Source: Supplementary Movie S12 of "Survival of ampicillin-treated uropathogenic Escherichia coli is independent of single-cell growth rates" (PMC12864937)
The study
The authors grow a clinical E. coli isolate, CFT073, in microfluidic chambers, expose it to ampicillin, wash the drug out, and follow single cells to ask which properties before and during exposure relate to their fate.

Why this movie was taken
It belongs to the part on the stress sigma factor RpoS. The native rpoS gene is replaced by an rpoS-mCherry fusion, so red reports RpoS-mCherry level; grey is phase contrast. Exponentially growing cells are under constant flow of M9 glucose medium (label "M9"), with 50 µg/ml ampicillin for 5 h; the exact start for this movie is not in the text available. The large outer circle is the SU-8 microchamber; the small inner circle is an SU-8 pillar supporting the overlying membrane. The meaning of the white arrow is not stated in the text available. One panel, images every 5 min, clock in h:min, 00:00 to 15:00. Scale bar 5 µm.

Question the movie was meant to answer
What happens to individual cells and their RpoS-mCherry signal before, during and after ampicillin, and are the two related?

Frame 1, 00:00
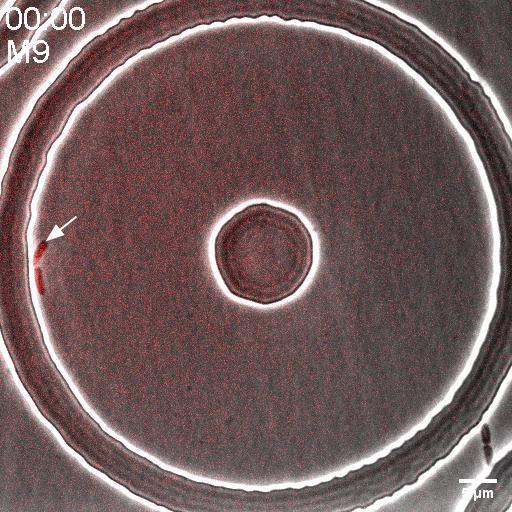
These are single cells of the uropathogenic E. coli isolate CFT073, held in a shallow chamber and fed flowing M9 glucose. A growing rod must keep inserting and cross-linking new peptidoglycan. Ampicillin blocks the cross-linking transpeptidases while wall cutting and futile synthesis continue, so actively growing cells usually lyse under turgor; a persister survives and regrows once the drug is washed out. RpoS redirects RNA polymerase to stress-protection genes. In other E. coli work, RssB and ClpXP keep it scarce during fast growth by degrading it, and starvation or stress lets it accumulate. Because the fusion replaces native rpoS, mCherry reports the balance of RpoS synthesis, degradation and dilution by growth, although fusion to mCherry could alter its turnover.

The cells are now in drug-free medium. Two short rods, each about 3 µm long, lie end to end against the chamber wall, probably sisters from a recent division. Both carry RpoS-mCherry clearly above background, including the arrowed one, so RpoS is detectable before any ampicillin arrives. A pair outside the chamber shows little signal, which hints at cell-to-cell variation, but background fluorescence is also weaker there. One frame cannot show whether any of these cells is growing or whether this RpoS level is unusually high.

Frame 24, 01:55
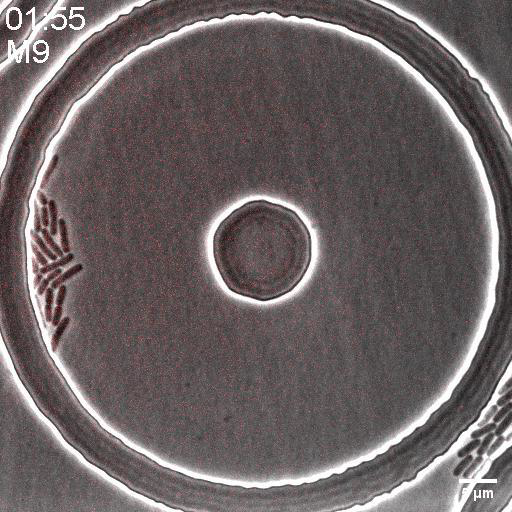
Both founder cells are growing exponentially, and neither was dormant. The arrowed cell and its neighbour elongate, each has divided by 00:25, and their descendants form a wall-hugging cluster of roughly 18 rods by 01:55, about three doublings at some 35 to 40 min each. The rods keep a normal length, so wall insertion and septation remain coordinated; this active wall synthesis is what would make them vulnerable to ampicillin. The dimmer lineage outside the chamber multiplies at a broadly similar pace, so the initial difference in signal did not bring an obvious difference in growth.

RpoS-mCherry per cell drops to a faint level, most sharply by 00:20, before any cell has divided. Growth dilution and continued RpoS degradation would lower it, probably as cells settle into steady growth. However, the surrounding background dims too, so bleaching or changed illumination may account for much of this early drop. No descendant now stands out clearly as RpoS-high.

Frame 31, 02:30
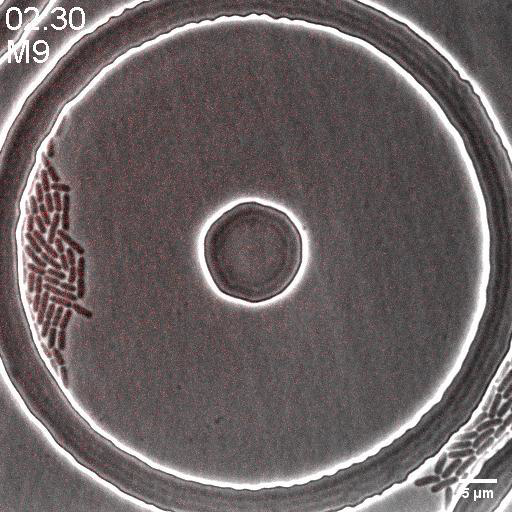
The cells remain in unperturbed exponential growth, still in drug-free M9. Over these 35 minutes the wall-hugging microcolony slightly more than doubles, from roughly 20 rods to somewhere between 40 and 50, so the earlier estimate of one doubling every 35 to 40 min still holds. Rods keep elongating and dividing without filamenting, swelling or lysing. As they fill the space against the wall, they push one another along it and into the open chamber, forming locally aligned rows in what still looks like a single layer. Cells deep in the cluster also stay normal in shape, with no sign that crowding is starving them; flowing medium probably keeps glucose available.

RpoS-mCherry stays faint and similar among sisters and cousins, with no change beyond frame-to-frame noise. That fits synthesis balanced by degradation and dilution, though small cell-to-cell differences could be hidden at this signal level. The lineage outside the chamber also keeps expanding.

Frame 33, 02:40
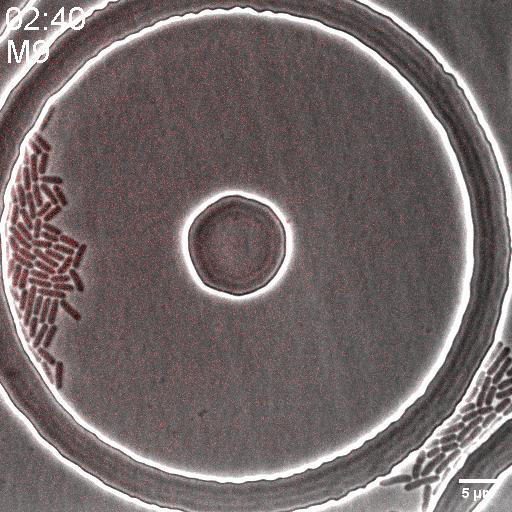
The cells are still growing in drug-free M9, and ten minutes is only about a quarter of their doubling time. The wall-hugging microcolony gains a modest number of rods and its open edge advances about 2 µm into the chamber, as expected if the earlier growth rate holds. Cell growth probably drives the new disorder at that edge: confined rods keep elongating and push on their neighbours, while edge cells, with open space on one side, pivot and splay outward, breaking the rows. The lineage outside the chamber also extends along its channel.

No cell has swollen, filamented or visibly lysed. The cells' brief fading at 02:35 is lost focus, since intact rods are back at 02:40.

RpoS-mCherry remains low and similar across the microcolony, with no cell standing out. Neither crowding nor the mechanical pushing has therefore produced a detectable RpoS response, and this remains the pre-drug baseline.

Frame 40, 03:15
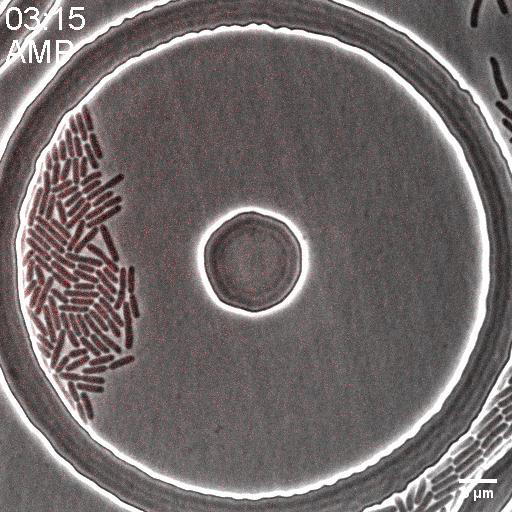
Ampicillin now enters the medium: the label switches between 03:00 and 03:05, so the cells have had at most about 15 minutes of drug, less if exchange into the chamber lags. They are still growing. The wall-hugging microcolony occupies nearly twice its earlier area, in line with its previous growth rate, and no cell visibly bulges or lyses.

Many rods now look longer, especially at the open edge, where several reach roughly 4 to 5 µm against about 3 µm before; the packed cells outside the chamber also look longer. Elongation is probably beginning to outrun septation. Ampicillin can inhibit the division transpeptidase PBP3 (FtsI) along with other PBPs, and existing cross-linked wall can carry turgor until enough weak points accumulate. Some long rods may instead be unseparated sister pairs.

RpoS-mCherry remains faint and similar among cells, so the drug has produced no detectable response yet. The dark rods newly present outside the chamber probably drifted in with the flow.

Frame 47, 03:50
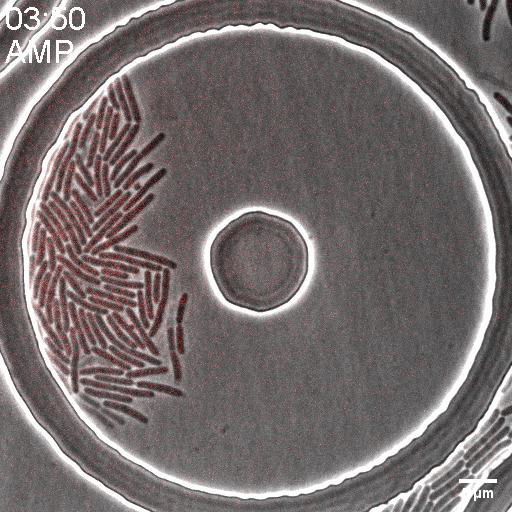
After about 45 to 50 minutes of ampicillin, the cells still add length, but septation lags further behind. Many rods now measure about 5 to 7 µm against 3 to 4 µm at 03:15, and the microcolony expands mainly by elongation. That strengthens the case for early PBP3 inhibition, with elongation-type wall synthesis still partly working. Longer rods bend and slide along one another, and a few separate from the open edge.

The first deaths probably occur now. Outside the chamber, a long dark rod elongates until 03:40, then by 03:45 only a faint streak remains nearby, as expected if its wall failed and cytoplasm escaped, although flow could have carried it off. A few rods at the microcolony's lower edge also turn pale and may be lysing, though defocus could mimic this. Most cells remain dense and intact.

RpoS-mCherry stays low and broadly uniform, so no clear induction accompanies the elongation.

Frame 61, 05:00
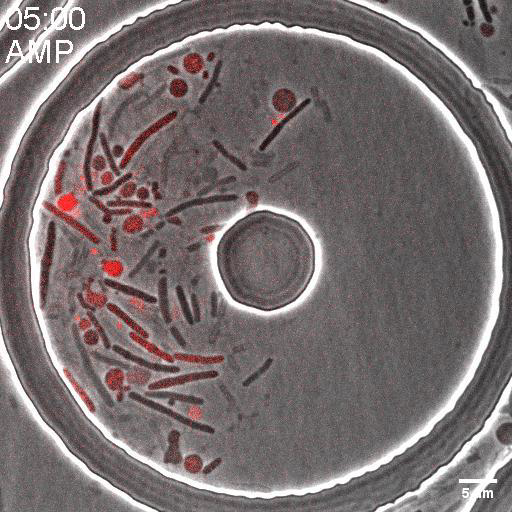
Ampicillin is now killing most of the population, nearly two hours into exposure. From about 04:00 scattered rods turn to pale ghosts, and between 04:25 and 05:00 losses spread through the microcolony, as expected when wall cutting outpaces cross-linking and turgor bursts the envelope. Other cells round into dense spheres, probably spheroplasts whose membrane still holds cytoplasm after the wall has failed. The remaining dense rods are often 7 to 12 µm long, so septation stays blocked. The lineage outside the chamber also largely disappears.

RpoS-mCherry is no longer uniform. One edge rod brightens by 04:15 and is clearly high at 04:35, but is gone in the next image at 04:40, lysed or carried off, so high signal did not ensure that it stayed. Several intact filaments now exceed the pre-drug level while others remain dim, suggesting uneven RpoS stabilisation or synthesis. The brightest compact bodies are less informative: thickness, aggregation or autofluorescence of dying cells could raise their signal. Density alone does not identify survivors.

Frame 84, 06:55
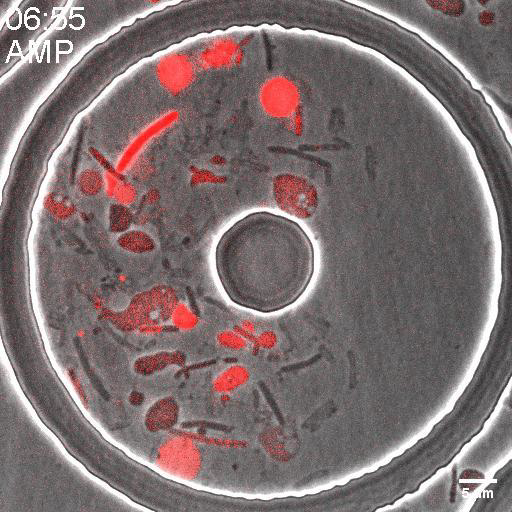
Nearly four hours into ampicillin, the wall-deficient cells are still metabolically active. Few dense rods remain; others have become pale ghosts, vanished, or rounded into spheroplasts. One spheroplast, near a rod at the open edge, swells from about 3 to 5 µm over this interval, probably by adding membrane without a constraining wall, with osmotic swelling contributing. New ones still form: left of the pillar a dim body buds beside a dim rod at about 05:40 and reaches 3 to 4 µm by 06:55 while that rod thins and pales, probably because its cytoplasm escapes through a gap in the wall. Others become lobed or contain clear vacuole-like spaces. This state is fragile: a bright sphere by the chamber wall at 06:35 is gone by 06:55, burst or carried off.

RpoS-mCherry now differs sharply between cells. The curved filament climbs steeply from about 05:00 and reaches the top of the display range by about 05:30 while remaining rod-shaped, so rounding cannot explain its rise; a bright body, a bulge or a neighbour, abuts one end. The enlarging spheroplast also brightens, which makes my earlier suspicion of dying-cell artefact less likely there. Continued synthesis with reduced RpoS degradation probably contributes. The new bud carries roughly twice the pre-drug signal, close to the typical level of cells still dense, and other large spheroplasts also stay dim. Survival remains untested while drug is present.

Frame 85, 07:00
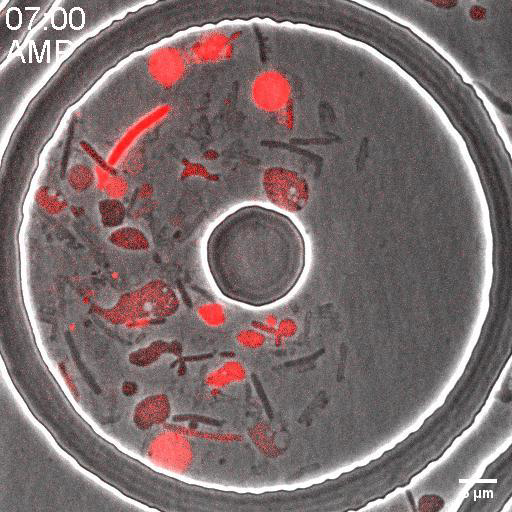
The population is near standstill over these five minutes of continued ampicillin: I see no new lysis and no cell resuming rod growth. The strongly RpoS-positive curved filament keeps its shape and length, and its signal stays at the top of the display range, so it still retains its contents and probably its turgor, though a further change in RpoS could not be seen. A dim rod crosses its end, so two cells in almost the same place, with the same drug exposure, differ sharply in RpoS. That points to cell-intrinsic differences rather than local conditions, although the dim rod may no longer be active.

The large spheroplast at the open edge remains about 5 µm across, with no measurable further swelling in this short interval. A few compact RpoS-mCherry-bright bodies below the pillar shift together by about 4 µm relative to it, one separating from the large lobed spheroplast, so they were only loosely held and flow probably moved them. Losses of such bodies therefore need not mean lysis. Small changes in lobed outlines fit soft, wall-deficient envelopes.

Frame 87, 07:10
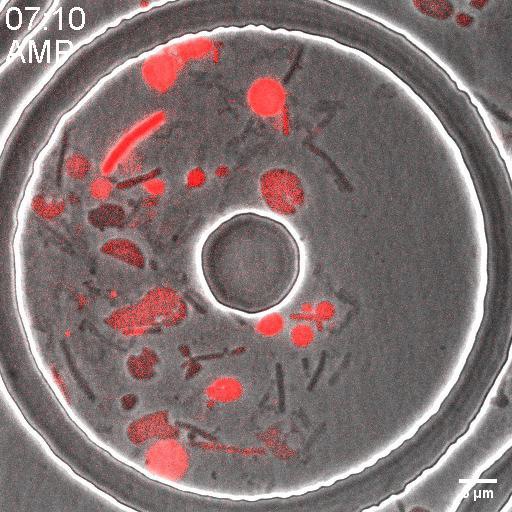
The wall-deficient cells relax toward rounder shapes after a mechanical disturbance, still in ampicillin. Focus is lost at 07:05; by 07:10 dead rods lie in new positions and the compact RpoS-mCherry-bright bodies below the pillar have moved roughly 6 to 8 µm, so a flow or pressure change probably jostled the chamber. The star-shaped body between the curved filament and pillar is now nearly spherical, and several others are smoother: without a rigid wall, membrane tension can round a cell once it is freed from confinement or attachments. Its brighter signal may simply reflect greater thickness, not new RpoS.

The RpoS-high filament keeps its rod shape and strong signal, so it probably still has a load-bearing wall. The dim rod has swung off it, and rounded bodies beside its end now separate, so the abutting bright body was probably a neighbour, not a bulge. Nothing here shows regrowth.

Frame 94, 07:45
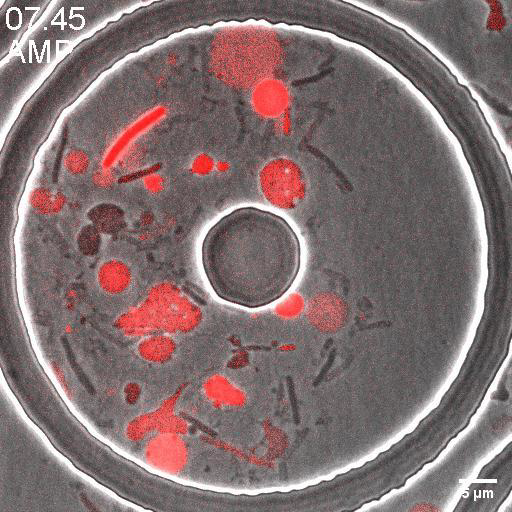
Wall-deficient cells keep remodelling and failing late in the ampicillin exposure. A dim cell left of the pillar pushes out a second lobe from about 07:20, and another beside the lower wall extends a tapered arm, probably through continued membrane growth or flow without a shape-setting wall. The half-moon cell rounds by 07:15, extending the relaxation seen earlier.

Several RpoS-high bodies lose their signal. The small sphere at the filament's end fades abruptly by 07:30, probably by leaking contents. An elongated body by the wall disappears between 07:20 and 07:30 as a pale disc about 9 µm wide appears nearby, perhaps its swollen, diluted remnant; its round neighbour disappears by 07:45. The cluster below the pillar collapses by 07:40 to one bright body and a paler sphere, through lysis, fusion or loss. High RpoS therefore does not guarantee envelope integrity.

The RpoS-high filament stays bright without measurable elongation, consistent with arrested growth and an intact wall.

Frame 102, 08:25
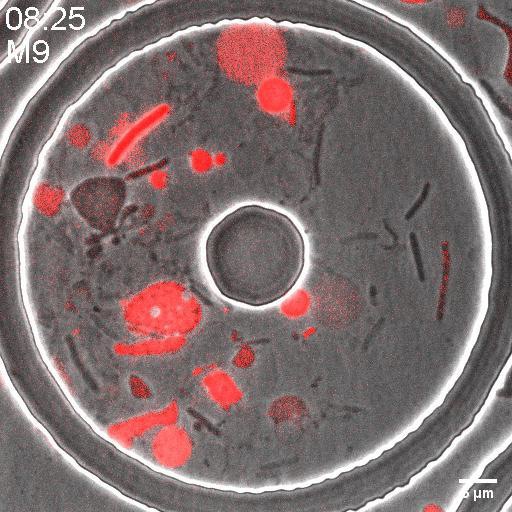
Ampicillin is washed out between 08:05 and 08:10, after about 5 h, but wall-deficient cells keep growing and failing across the switch. The dim lobed cell left of the pillar splits its fate. Its main part enlarges from roughly 5 to 7.5 µm across, probably by adding membrane. Its second lobe, 3 to 4 µm long at 07:45, narrows away from it and by 08:20 to 08:25 becomes several dense bodies about 1 to 2 µm across, while a small teardrop pinches out on the other side. This could be fragmentation of dying cytoplasm or L-form-like division; both parts carry little RpoS-mCherry, about the pre-drug level by 08:05. The oval cell beneath the large lobed one stretches from about 5 to 9 µm, perhaps partly squeezed by its rounding neighbour, whose vacuole-like space enlarges.

One RpoS-positive spheroplast abruptly becomes a wider, paler disc by 08:05 and vanishes by 08:20. That sequence strengthens the earlier idea that pale discs are swollen, leaking remnants. The large spheroplast above the pillar is lost by 08:00, burst or carried off.

Several rods, one modestly RpoS-positive and about 10 µm long, appear in the empty half by 07:50, too fast for growth and so probably carried by flow.

The RpoS-high filament stays intact but does not lengthen: 15 to 20 minutes without drug is too short to judge recovery.

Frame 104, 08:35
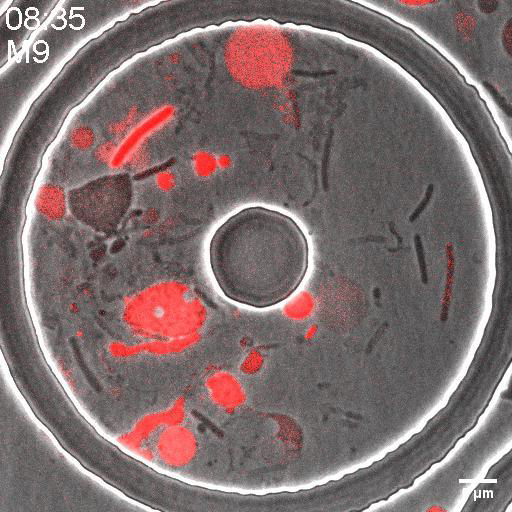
Removing ampicillin has not yet stopped envelope failure, because cells that lost wall integrity under the drug remain fragile 25 to 30 minutes after washout. The RpoS-positive sphere beside the large pale disc disappears between 08:25 and 08:30 without leaving a disc of its own, through abrupt bursting or flow. A small RpoS-positive body above the lower wall also goes. By 08:35 the short rod beside the lost sphere has given way to a patchy halo, as expected if it leaked, and a pale round cell near the lower wall has become a crescent around a clear space.

Other wall-deficient cells still enlarge. The RpoS-low cell left of the pillar widens from about 7.5 to 9 µm and flattens against its neighbours. The small bodies shed from its lobe stay dense just below it, and one swells from about 1 to 2 µm, so at least some kept a sealed membrane. The body beneath the lobed cell lengthens from about 9 to 11 or 12 µm and narrows at its middle. This probably reflects continued membrane growth without a shape-setting wall, with compression contributing; none of it is yet recovery as rods.

The RpoS-high filament and the dimmer RpoS-positive rod remain intact without measurable elongation.

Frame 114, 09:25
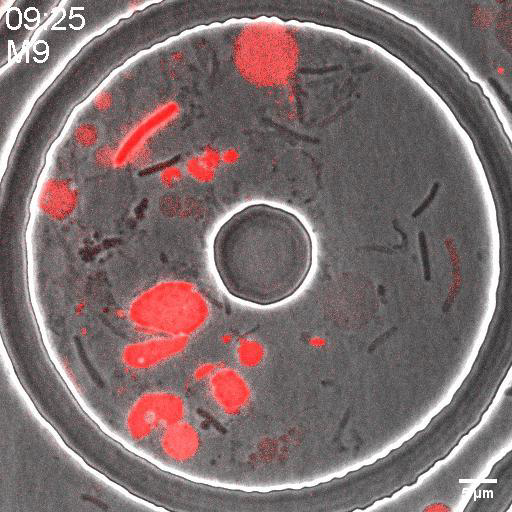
Wall-deficient cells now follow diverging paths 30 to 80 minutes after washout, and one RpoS-low remnant begins to look like a rod again. The large RpoS-low cell left of the pillar swells to about 10 µm and empties to a faint disc between 08:55 and 09:00; one body shed beside it swells to about 4 µm and is lost in the same five minutes. The clump of dense bodies shed from its second lobe survives, and from about 09:15 it extends a straight process the width of a normal rod. That suggests wall synthesis and rod shape are being restored in a piece of a wall-deficient cell, as reported for E. coli made wall-deficient with penicillin G and then freed of drug (PMC7991099), though regrowth is not yet established.

Failure still claims RpoS-positive cells. The sphere touching the pillar widens and pales by 09:15, then vanishes by 09:25, again consistent with swelling before rupture. The modestly RpoS-positive rod bends and loses density by 09:25, probably lysing, so keeping a rod shape through ampicillin did not ensure survival.

Other bodies remodel. The stretched cell beneath the lobed one shortens and thickens, and the tapered arm at the lower wall retracts. The small body below the pillar rounds and brightens, suggesting RpoS accumulation, although thickness may contribute. Spheres near the filament gain lobes, as L-form-like growth would produce, but division is not established.

The RpoS-high filament stays intact; any lengthening is under 1 µm, too little to call regrowth.

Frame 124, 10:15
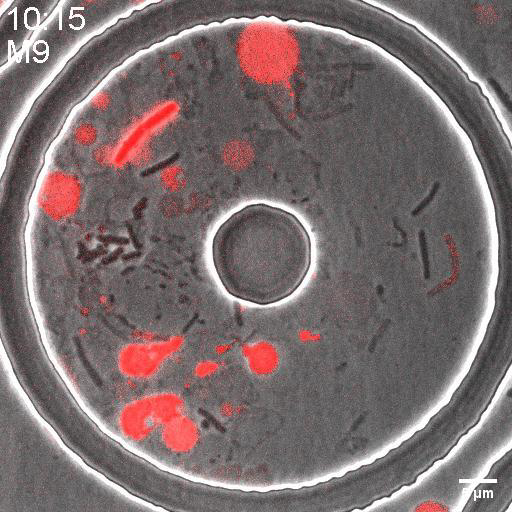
A survivor lineage is regrowing from a wall-deficient cell. The clump left of the pillar, which came from the second lobe of the RpoS-low cell, frees its first separate rod by about 09:35 to 09:45, and by 10:15 six to eight rods about 2 µm or longer surround a still misshapen core. The rods arise in place from the clump, image after image, so the survivor is rebuilding its wall and septating about two hours after washout, and flow delivery is not needed to explain it. Its source carried modest RpoS-mCherry under ampicillin, near the typical level of the cells still dense and far below the curved filament, falling to about the pre-drug level around washout. A second dense body shed from the same cell does not grow.

The large, strongly RpoS-positive wall-deficient cell beside them swells from about 10 to 13 µm between 09:40 and 10:00, presumably by water entry and membrane expansion; it is gone by 10:10 and only scattered debris remains, as expected after rupture. The oval cell nearer the lower wall rounds up at 10:10 and is lost by 10:15. The lobed spheres near the filament give way to one pale disc by 09:35, so they were not recovering as L-forms as I suggested.

The RpoS-high filament stays intact without lengthening. So far, high RpoS accompanies persistence of this envelope, while the regrowth comes from a dim cell.

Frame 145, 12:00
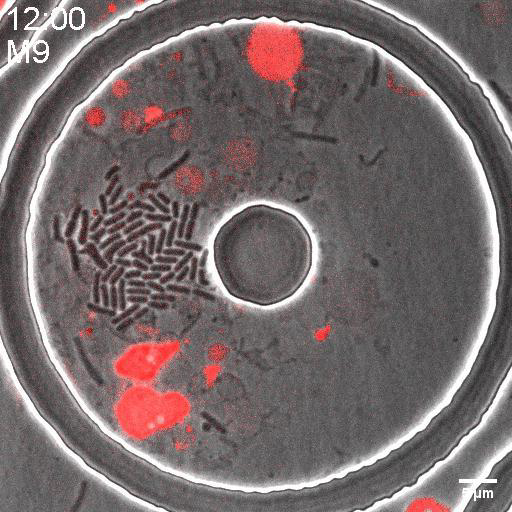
A survivor lineage has resumed exponential growth while the RpoS-high filament dies. The RpoS-low cluster grows from six to eight rods and a misshapen core to about 80 to 100 by 12:00, more than three doublings at about 30 to 35 min each, close to the pre-drug pace. Misshapen, branched cells persist in it, most clearly until about 11:40, but most progeny are regular rods, so septation and shape control are largely restored; the irregular cells fit a founder that had to rebuild its wall after losing it.

The filament, which I had read as keeping a sound envelope, fails between 10:40 and 10:45. A thin pale rod remains beside a compact RpoS-mCherry-bright body, as if its wall broke and cytoplasm squeezed out. High RpoS therefore did not ensure recovery here, more than two and a half hours after washout.

Large RpoS-positive spheroplasts swell and fail. Of the two beside the lower wall, the round one is lost between 11:00 and 11:05, leaving granular residue while its neighbour does not enlarge, so it burst. The neighbour then swells markedly from about 11:50 and by 12:00 touches the large body above it. The ones near the chamber wall and below the pillar are gone after 11:40, but loose rods also move then, so flow may have removed them. A dense RpoS-low rod near the colony never elongates.

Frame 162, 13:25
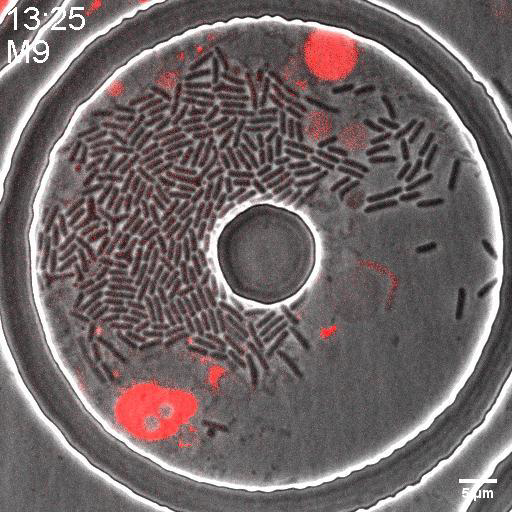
The survivor lineage keeps growing exponentially, five hours after washout, and now physically remodels the chamber. Its roughly 80 to 100 rods become some 400 by 13:25, a little over two doublings at about 35 to 40 min each, and they wrap around both sides of the pillar. Most rods are regular, about 2 to 3 µm long, so wall synthesis and septation remain coordinated; a few near the founding region still branch into Y shapes, a lasting trace of the lineage's wall-deficient origin. From 12:55 rods also spread into the open half, probably shed from the edge and carried by flow.

The advancing cells push the RpoS-positive spheres and the non-growing rod ahead of them. Of the two large RpoS-high bodies by the lower wall, the upper disappears between 13:05 and 13:10 without matching enlargement of the lower, which favours rupture over fusion. The lower one's vacuole-like spaces enlarge.

RpoS-mCherry stays low throughout the colony, as it was in the wall-deficient fragments that founded it after washout.

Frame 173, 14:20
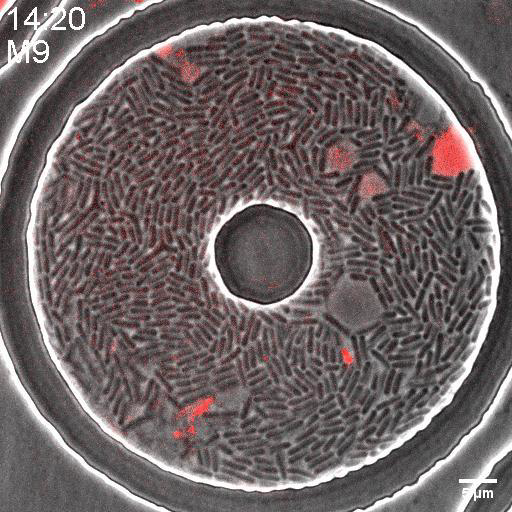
The survivor lineage keeps multiplying and by 14:10 fills almost the whole chamber, roughly six hours after washout. From about 400 rods it reaches perhaps 1,000 to 1,200, in line with its earlier doubling time. Shed rods seed the open half ahead of the front by 13:35, then grow and pack together, so dispersal probably speeds filling. A few Y-shaped cells remain on the founding side.

The large RpoS-high body by the lower wall rounds from about 11 by 8 to 11 by 11 µm by 13:50, while its vacuole-like spaces shrink. It is gone by 14:00, most likely ruptured. The filament's faint remnant also disappears by 13:35.

The colony's growth pushes the other large RpoS-high sphere some 20 µm along the wall and squeezes it into a wedge. Dimmer spheres become angular, as soft, wall-deficient bodies would. None of these visibly regrows.

Descendants remain RpoS-low. The slightly stronger signal on the founding side is most simply uneven illumination, because that side of the chamber was already the brighter one when nearly empty at the start; early nutrient limitation in the crowd could add to it.

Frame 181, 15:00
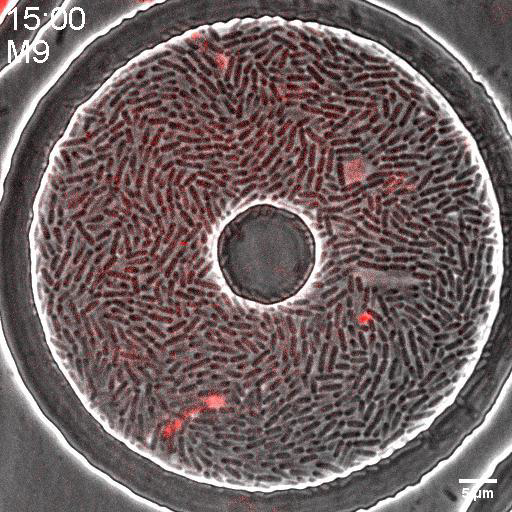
The survivor lineage now packs the chamber almost completely, and its growth crushes the last wall-deficient cells. The RpoS-high wedge by the wall shrinks by 14:25 as signal appears just outside the chamber, and by 14:35 only faint patches remain, as if pressure ruptured it and squeezed contents past the wall. A dimmer RpoS-positive sphere flattens, then breaks into streaks between rods; the large RpoS-low body is pressed from a hexagon into a pale sliver. The other sphere becomes square, and the RpoS-bright compact bodies persist without regrowing.

Rods fill the remaining gaps but probably do not double within the chamber, so growth may be slowing or cells may be escaping; dark rods over the surrounding wall support some overflow.

RpoS-mCherry rises within rods on both sides of the chamber, by roughly half or more between 14:20 and 15:00, while the signal outside the chamber does not change. The rise is gradual over many images, so it is not a single shift of focus, although sharper focus and denser packing may add to it. Crowding and local nutrient limitation are probably raising RpoS. In this chamber, high RpoS during ampicillin did not predict regrowth: the lineage that recovered came from a dim wall-deficient cell.

